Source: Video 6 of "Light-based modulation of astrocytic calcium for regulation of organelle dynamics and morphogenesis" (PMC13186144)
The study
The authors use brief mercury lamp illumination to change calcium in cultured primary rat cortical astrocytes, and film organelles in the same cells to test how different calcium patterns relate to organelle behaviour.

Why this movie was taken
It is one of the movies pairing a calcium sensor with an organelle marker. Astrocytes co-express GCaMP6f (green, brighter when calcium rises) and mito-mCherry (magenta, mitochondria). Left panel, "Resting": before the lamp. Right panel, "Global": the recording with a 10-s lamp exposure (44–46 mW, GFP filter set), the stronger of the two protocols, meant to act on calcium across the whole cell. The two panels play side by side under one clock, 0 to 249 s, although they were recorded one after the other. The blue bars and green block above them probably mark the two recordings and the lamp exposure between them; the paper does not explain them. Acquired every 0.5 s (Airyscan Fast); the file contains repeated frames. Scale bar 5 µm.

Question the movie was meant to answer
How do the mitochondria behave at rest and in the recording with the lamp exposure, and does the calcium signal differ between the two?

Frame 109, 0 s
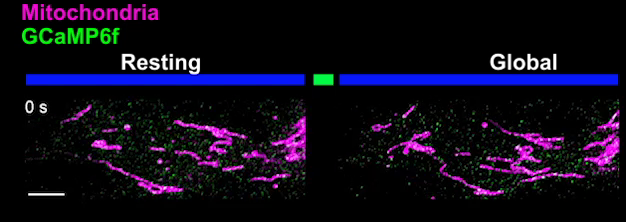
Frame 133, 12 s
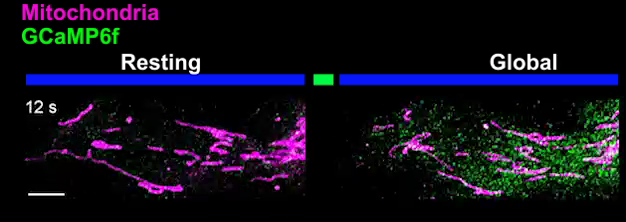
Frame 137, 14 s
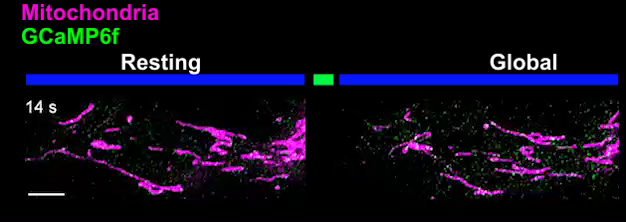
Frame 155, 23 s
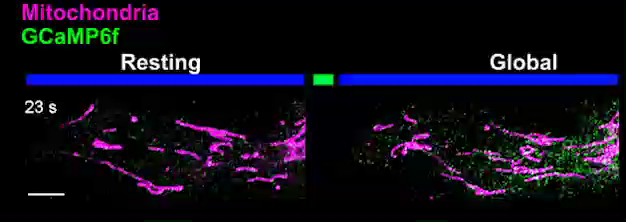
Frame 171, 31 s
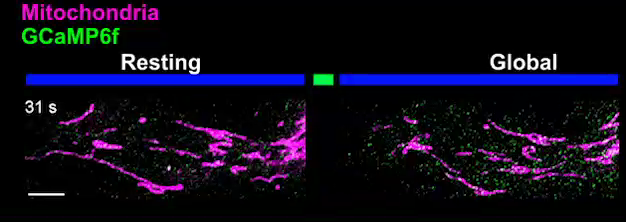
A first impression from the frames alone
Calcium rises may differ in place as well as frequency: middle and outer half at rest, crowded half in many Global rises. Seen: the brightest resting rise (196 s) fills the middle and much of the sparse half but is weaker at the crowded edge; the 142 s rise also favours the middle and outer half. The brightest Global rises (12 and 217 s) are strongest toward the crowded end, and the 217 s rise leaves the outer strip dim. My summary called the difference mainly one of frequency. Inference: release excitability could have moved toward the cell body side after the lamp, or stores in the outer strip may not refill between frequent rises.

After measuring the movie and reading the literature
After the lamp, calcium rises reach toward the soma
In one astrocyte process, the five calcium rises seen at rest are weakest toward the cell-body end, while 28 of 33 rises recorded with the strong lamp exposure have a larger share there; the source paper already describes this change from local to cell-wide calcium.

What limits this first: one cell, five resting rises, and no lamp-free second recording, so whether the lamp caused the change in this strip cannot be tested.

A resting astrocyte fires calcium in small territories of its processes; stronger stimulation also brings in the thick proximal cytoplasm and soma. Does this strip show a change of place, or only more events? It shows both. The crowded-end share is 0.06-0.30 in the five resting rises; 28 of 33 Global rises exceed all of them, and the same 28 of 33 holds after dividing by local baseline. All Global amplitudes fall within the resting range, so brightness does not explain it, and no run of five Global rises is as low as rest. The direction held in 36 settings, more weakly in some.

Wording needs narrowing. The 196 s rise peaks in the middle with equal ends (28/48/28); 12 s and 217 s are crowded-end rises (9/27/42; -1/8/36); but 42 s and 212 s in Global are outer-biased. The outer third went from 8 to 27 peaks while the crowded third went from 4 to 33. The outer strip did not fall quiet; the soma side was added.

The crowded end is the soma side by the labels of Fig. 3B. Other movies support soma recruitment in two of three: v2 0 to 21 soma rises, v5 0 to 5; v4 is too noisy except for large rises. A shift of relative weight repeats only in v2; v5 does not show it.

The idea that excitability moved toward the cell body fits but was not measured. Failed refilling is not supported: outer amplitude does not depend on time since the last outer rise (rho 0.03). Only the 217 s rise, 5 s after an outer rise, looks like it. A field or focus change may contribute, since mitochondria rearranged and red fell at both ends, but green baselines changed nearly evenly.

The paper reports the general result: hotspots at rest, cell-wide Global waves preceded by multifocal spikes, soma frequency raised (Fig. 2L). It does not plot a profile along the process in the figures opened. In vivo work describes conditional soma recruitment. My earlier idea that the lamp desynchronises the two ends failed when one bright rise was left out (0.53 against 0.48). What remains is that 7 of 33 Global rises, and 1 of 5 resting rises, stay at one end: a small refinement, scored low.

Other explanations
1. Outer stores not refilled between frequent rises. AGAINST: outer amplitude during crowded-end rises is unrelated to time since the last outer rise (rho=0.03, p=0.88); outer share unrelated to preceding interval (rho=0.01) or time (rho=-0.05); outer peaks increased 8 to 27. FOR: 217 s rise silent in the outer third, 5 s after a strong outer rise. About 5% as general cause. ER calcium not measured; 1-s sampling.
2. Focus, field or display change between recordings. FOR: panel offset about 3 px and mitochondrial correlation 0.62; red lower at both ends in Global (18.9 to 13.1; 45.2 to 35.0). AGAINST: green baselines scale 1.17/1.17/1.25, and division by local baseline leaves 28 of 33. Sole cause about 10%.
3. Too few resting rises or chance. AGAINST: no run of five Global rises is as low. One cell remains one cell. About 5%.
4. Time or handling rather than the lamp. Not testable in this cell. In v4 a second resting recording after 2 h DMSO shows a visible process rise at 3 s and no soma rise of at least 0.5, but it is noisy and another cell. The paper's wavelength and laser controls (Fig. 1G,H) show no change in event count, not in place. About 10%.

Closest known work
PMC13186144 (opened): nearest. Same recording; hotspot-limited rest, cell-wide Global, soma frequency raised. Differs: no amplitude profile along a process.
PMC11649242 (passages opened): mouse cortex, arbor rises reach the soma once about 23% of domains are active, IP3R2 needed. Same conditional soma recruitment; in vivo sensory stimulation, not light.
PMC11089000 (passages opened): hippocampus in vivo; process signals reach the soma depending on arousal and prior calcium. Same conditionality; directional spread and history were measured there, whereas I found no history effect.
PMC6284150 (abstract only): model of local and global calcium.
Left as new: only the within-process profile in one cell, a refinement.

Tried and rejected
Desynchronisation after the lamp: I first read a fall in outer-crowded correlation from 0.76 to 0.48; it came from one rise (0.53 without 196 s) and is withdrawn. Refill/refractory dependence: none. Trend within Global: crowded share 0.42 first half, 0.41 second. Direction of spread: weak lag asymmetry, could be slower decay; undecided at 1-s sampling. v4 soma/process ratios: not relied on, resting counts are noise-dominated. v14 as sham: unusable. Saturation: no green pixels above 250.

